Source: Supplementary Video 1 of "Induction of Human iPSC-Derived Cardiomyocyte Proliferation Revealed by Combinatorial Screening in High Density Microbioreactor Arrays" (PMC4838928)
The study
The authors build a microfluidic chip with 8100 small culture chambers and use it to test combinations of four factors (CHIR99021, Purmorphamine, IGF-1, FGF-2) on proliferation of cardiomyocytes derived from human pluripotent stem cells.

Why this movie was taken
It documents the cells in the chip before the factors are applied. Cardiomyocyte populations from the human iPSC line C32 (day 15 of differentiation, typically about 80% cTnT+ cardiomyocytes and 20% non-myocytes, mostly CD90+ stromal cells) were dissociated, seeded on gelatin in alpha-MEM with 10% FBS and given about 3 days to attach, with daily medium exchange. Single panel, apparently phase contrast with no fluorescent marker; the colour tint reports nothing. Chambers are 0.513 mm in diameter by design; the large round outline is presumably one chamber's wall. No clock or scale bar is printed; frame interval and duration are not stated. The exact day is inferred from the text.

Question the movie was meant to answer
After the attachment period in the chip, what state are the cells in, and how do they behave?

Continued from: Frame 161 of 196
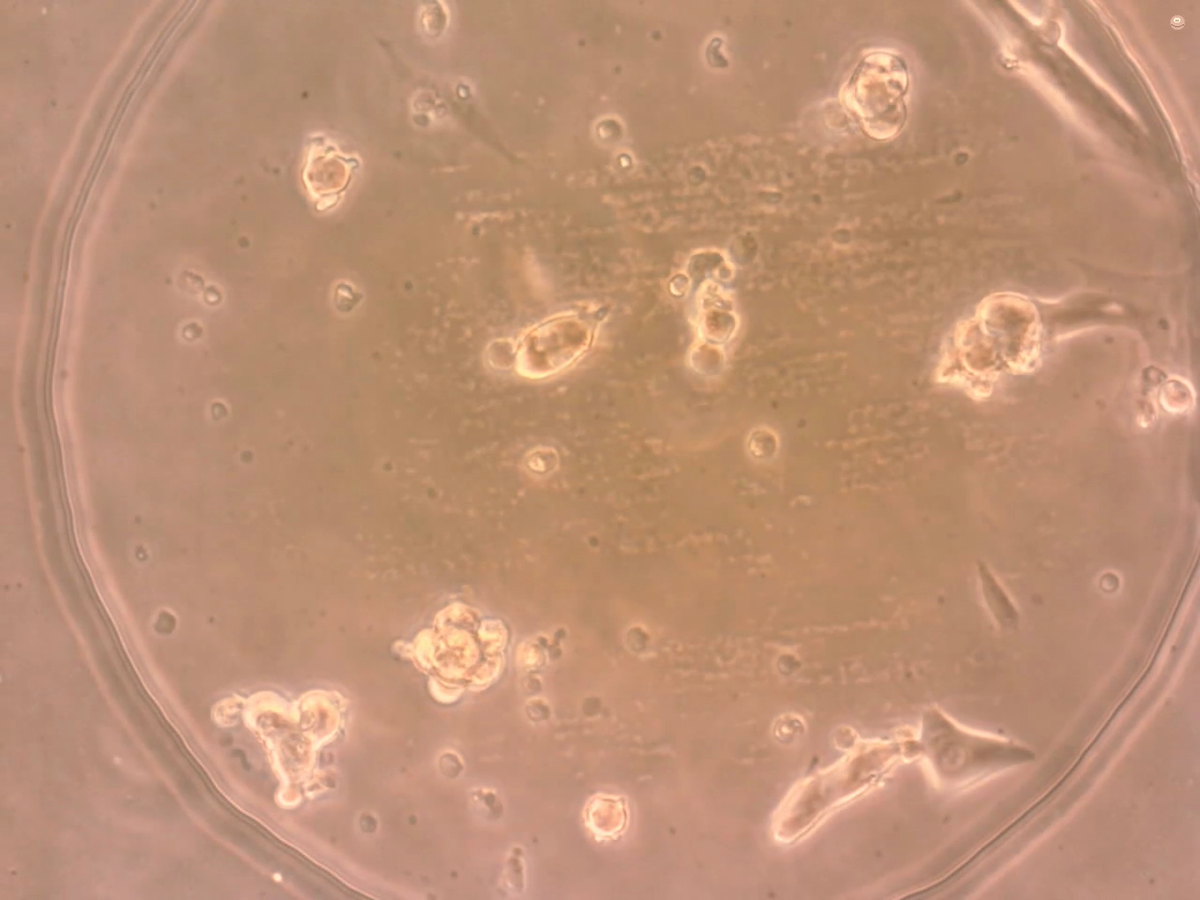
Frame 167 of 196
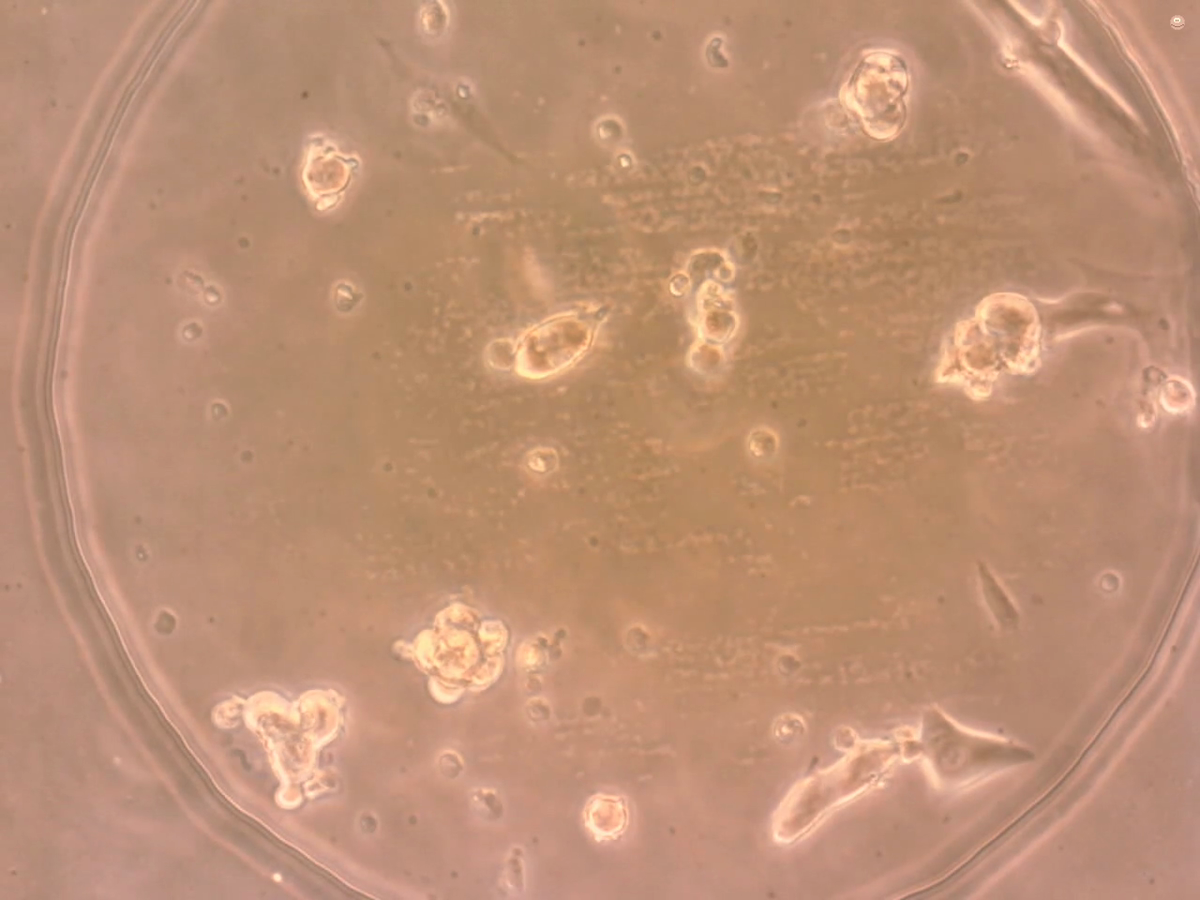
The heart-shaped clump and the small compact clump contract here, at about frames 162 to 164 and at frame 164. The rosette, already contracted, holds until it begins to relax at frame 167, so the rosette and heart-shaped clump are shortened together for several frames. The wall-side clump finishes relaxing at about frame 162.

The elongated-triangular pair remains at rest. Its contact and attached round body do not move toward the triangular cell, so a slightly softer edge is not a beat.

The heart-shaped clump comes about 43 frames after its last contraction and the small clump about 24, both a little longer than before. Slower firing in two separate groups at once could be a shared effect, such as cooling on the stage, or uneven timing of the recorded frames. The movie cannot separate these.

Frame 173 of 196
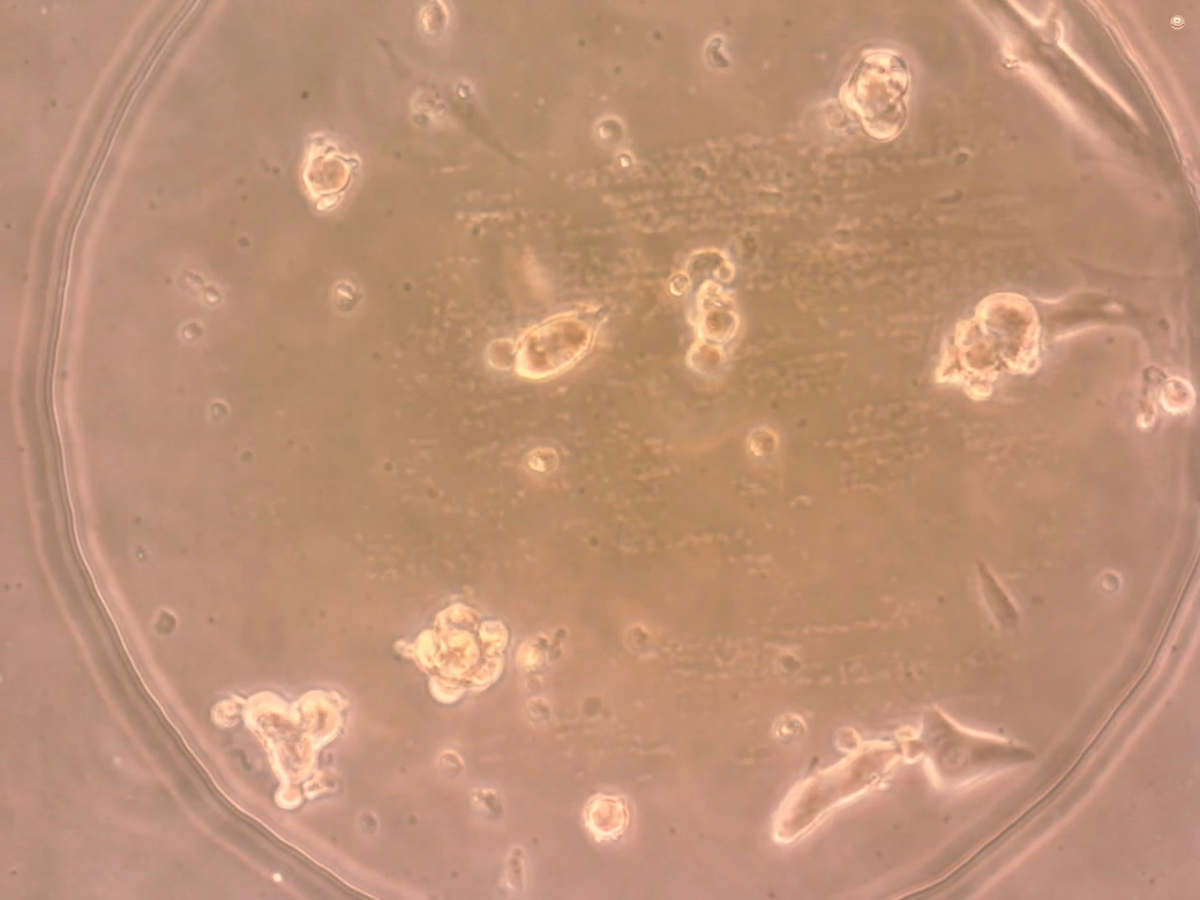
The elongated-triangular pair contracts at about frames 171 to 174, its contact and the attached round body again drawn toward the triangular cell. The interval is about 33 frames, the longest for this pair so far, so its rhythm is only roughly regular.

The other active groups are relaxing. The rosette returns to its resting arrangement by about frame 168, the small compact clump by about 170 and the heart-shaped clump at 172 and 173. The wall-side clump is at rest. Contraction in one group as its neighbours recoil again shows that each follows its own pacemaker.

The lone spindle near the pair stays still. Because it does not touch the pair, it cannot be pulled by them, and it shows no twitch of its own, which leaves it as a possible stromal cell or a quiescent cardiomyocyte.

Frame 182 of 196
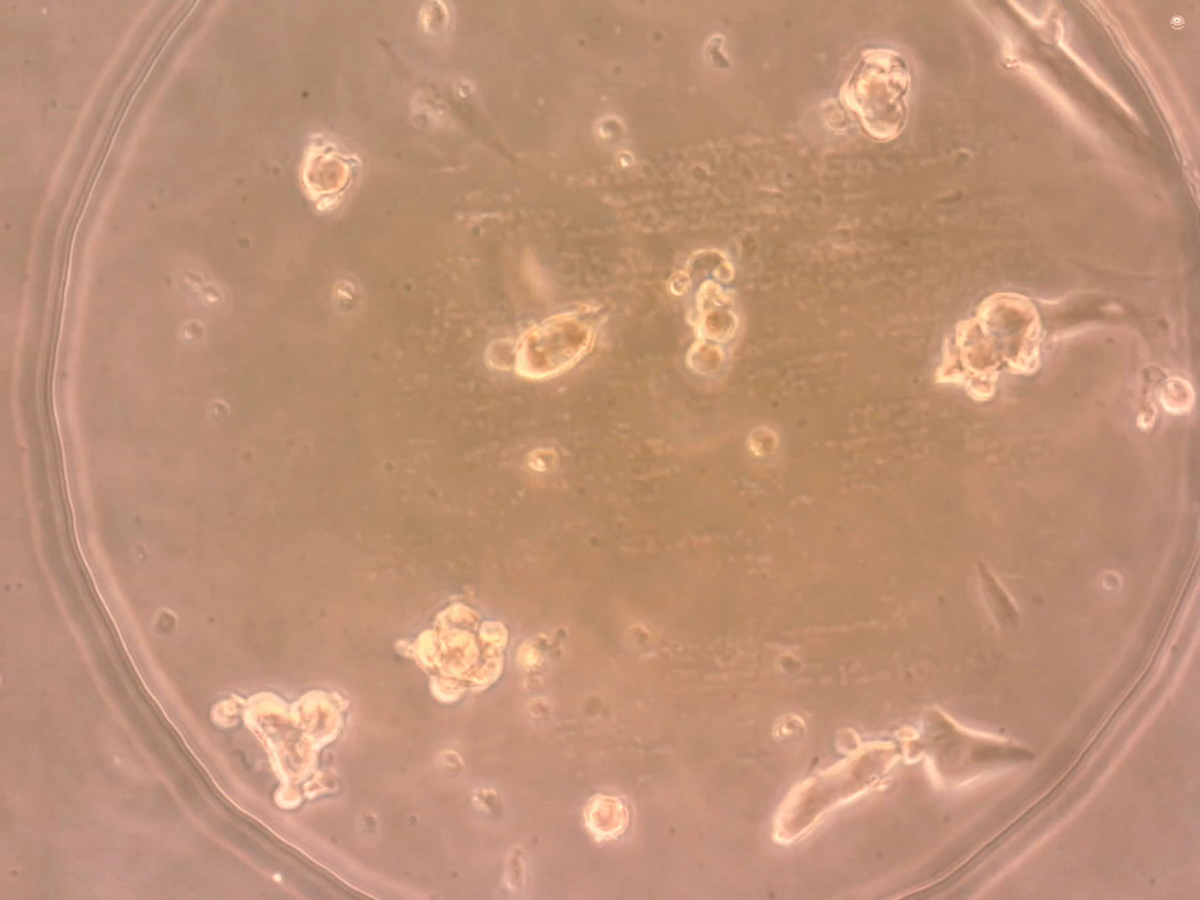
The elongated-triangular pair stays contracted throughout, with its contact and attached round body held toward the triangular cell up to frame 182. This hold, about nine or ten frames from its start, is similar to earlier ones, and recoil has not yet begun in earnest. Detail along the elongated cell's upper edge changes during the hold, but the displacement does not reverse.

The wall-side clump contracts at about frames 177 and 178, keeping its interval of about 27 frames, and the small compact clump follows at about 180 and 181. The pair and the wall-side clump are therefore shortened at the same time here, whereas they usually alternate. The pair's previous interval was longer, so its phase slipped relative to the steadier wall-side clump. This drift in phase is good evidence that the two are not coupled.

The rosette and the heart-shaped clump are at rest between beats, and the oval cell near the chamber centre shows no twitch.

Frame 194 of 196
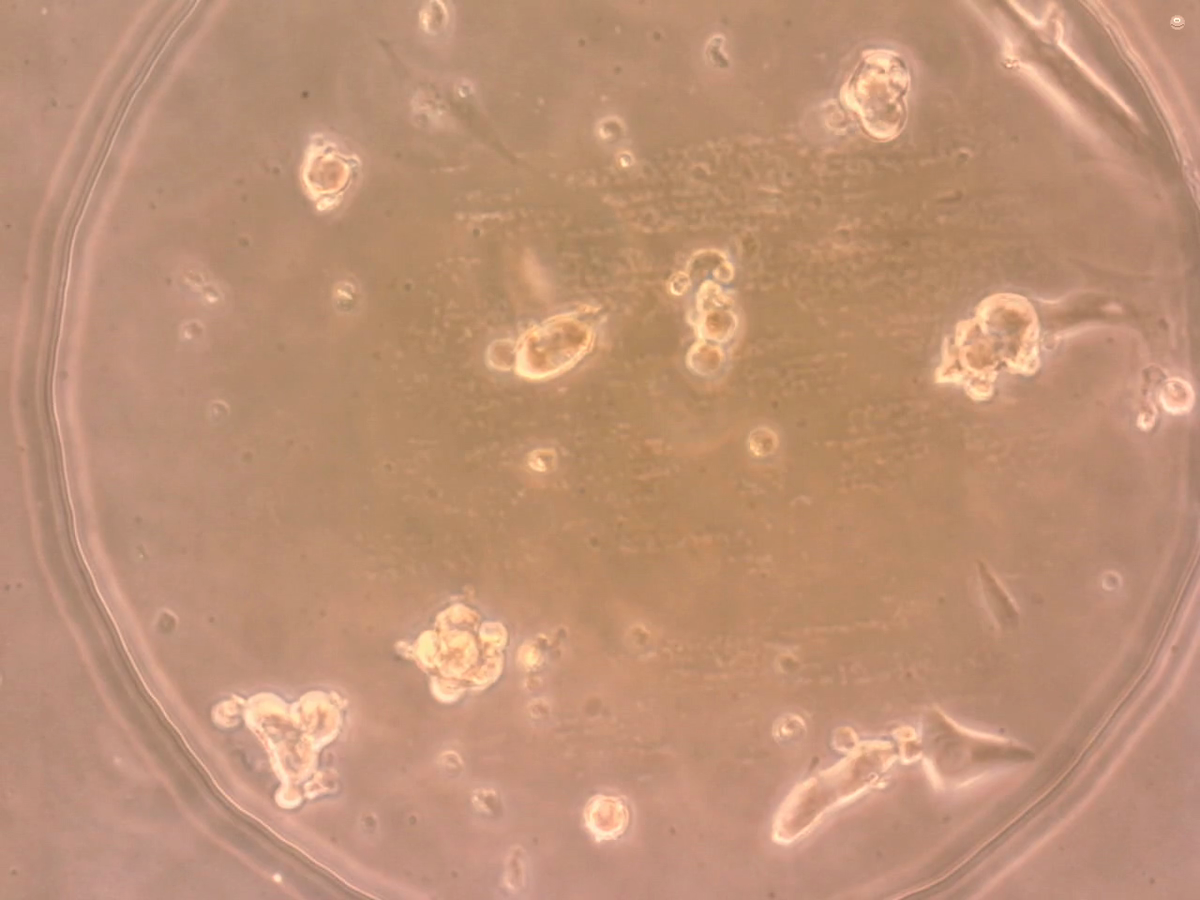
The elongated-triangular pair relaxes at frame 183, the contact and attached round body springing back from the triangular cell, and it then rests. The wall-side clump relaxes at about frames 185 to 187 and the small compact clump at about 186 to 188. The rosette contracts over about frames 186 to 190 and lets go at 192, and the heart-shaped clump begins to shorten at frame 194.

The rosette's beat is short, about five frames instead of roughly nine, and comes early, after about 29 frames. The heart-shaped clump also starts early, about 31 frames after its last beat rather than about 40. Separate groups are unlikely to speed up together by chance. Uneven frame timing near the end of the recording is a simple explanation, so I would not read this as faster pacing.

The oval cell, the chain of rounded cells near it and the lone spindle still show no twitch. They may be unexcitable, too weakly contractile to see, or stromal.

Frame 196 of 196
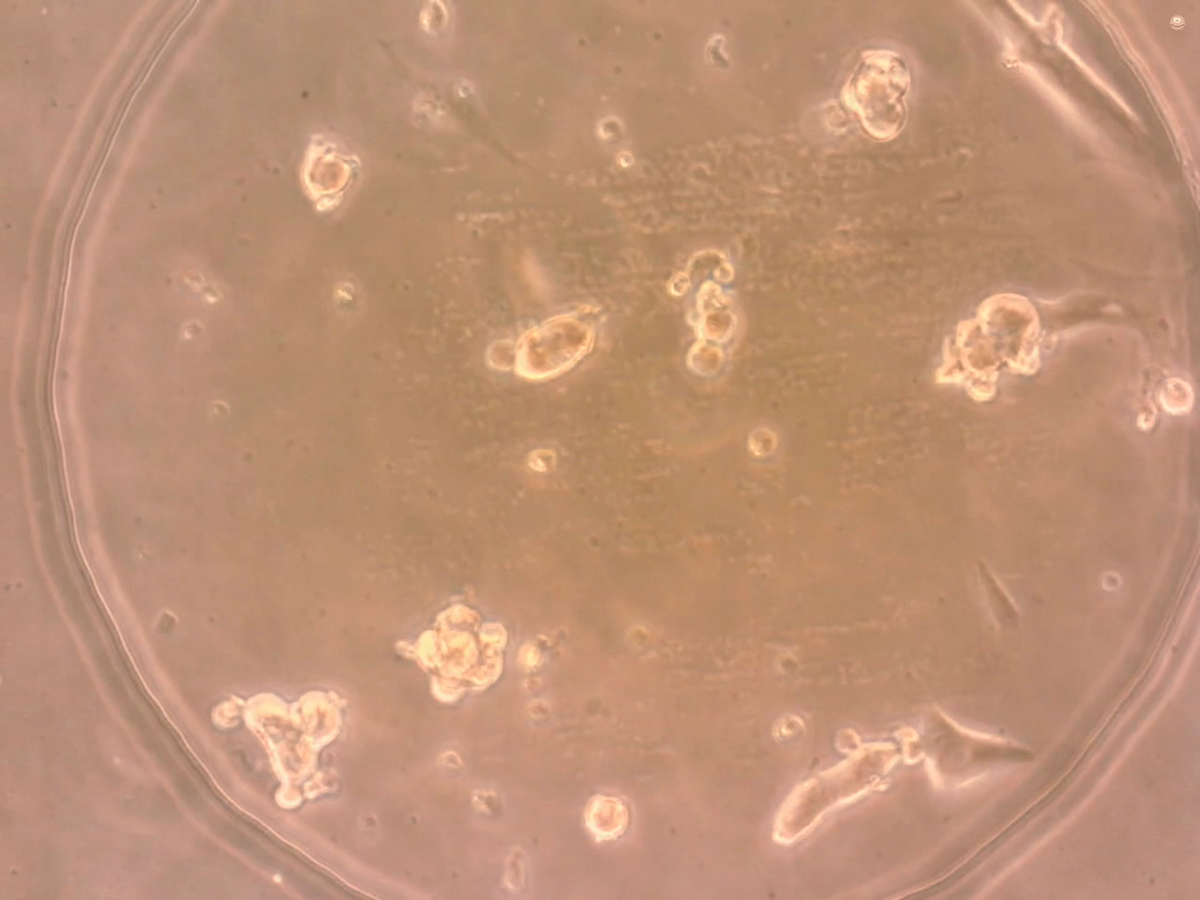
The elongated-triangular pair contracts in the last frame: its contact and attached round body move toward the triangular cell by about as much as in earlier beats. The wall-side clump shifts into its contracted position in the same frame, and the heart-shaped clump is already shortening.

Both movements come early, about 23 frames after the pair's previous beat and 17 after the wall-side clump's, which had kept close to 27. Two unconnected groups jumping almost their full distance in one frame suggests that time was skipped before this frame. The contractions are probably real, but the interval should not be taken as a change in rhythm or as sudden synchrony.

The recording ends with at least five separate groups shown to beat on their own schedules, within a culture that is still sparse and only partly spread.

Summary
Three days or so after seeding, this mixed human iPSC-derived heart population is sparse and only partly spread, but much of it is beating. At least five separate groups contract spontaneously: the elongated-triangular pair, the wall-side clump with its flattened neighbour, the rosette, the heart-shaped clump and a small compact clump across the chamber. Displacements are small, from about 0.3 to 1.5 micrometres taking the chamber as 0.513 mm wide, and each contraction returns to the same resting shape. Debris, the chamber wall and the lone spindle show no such twitch, so flow and stage drift are not the cause. No cell visibly migrates, divides or detaches.

Each group keeps its own rhythm: about 19 frames between beats for the small clump, 27 for the wall-side clump, 28 for the pair, 34 for the rosette and 40 for the heart-shaped clump. Contractions usually last about 6 to 13 frames. In the pair, the contact moves toward the triangular cell while the elongated cell lengthens by about a micrometre, so the triangular cell or the junction is the likelier source of force. Calcium release and myofibril shortening would explain the twitches, though neither is visible.

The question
The movie answers it well. After the attachment period some cells are spread and many remain in rounded clumps, yet several groups beat spontaneously, from the first frames (1 to 18) to the last. This shows working contraction, and by inference excitation-contraction coupling, before any factor is applied. There is no chamber-wide synchrony: the rosette contracts at frames 52 to 53 as the heart-shaped clump beside it relaxes, and the pair and wall-side clump mostly alternate. The oval cell, the chain of rounded cells, the rounded clump near the opposite wall and the lone spindle show no twitch above the detection limit. Without markers or a known frame interval, the movie cannot give cardiomyocyte purity, the viability of the quiet cells or the beating rate in seconds.

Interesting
1. The groups beat at rates differing about twofold in one chamber and one medium. Sparse seeding probably leaves them electrically separate, so each shows its own pacemaker rate; isolated stem-cell-derived cardiomyocytes elsewhere also vary widely (PMC8178324). Confidence is high for independence, moderate for the cause. Calcium or voltage imaging across graded seeding densities would show whether contact brings one rhythm.

2. The elongated cell is stretched while its triangular neighbour shortens. The spread triangular cell may be the cardiomyocyte and the elongated one a passive or weaker partner. Confidence is high for the direction of motion, moderate for the source, low for identity. Calcium imaging followed by cTnT, CD90 and connexin-43 staining would separate these.

3. Rounded clumps beat even though they have barely spread, so poor spreading does not mean loss of contractile function. Many cells remain clustered, perhaps because dissociation was incomplete or cadherin adhesion outcompetes gelatin. Confidence is high for the beating, low for the cause of rounding. Comparing gelatin with fibronectin or laminin, with a viability dye, would test this.

4. Intervals seem to shorten in several unconnected groups near the end. Uneven frame timing is likelier than faster pacing. A recording with time stamps would settle it.

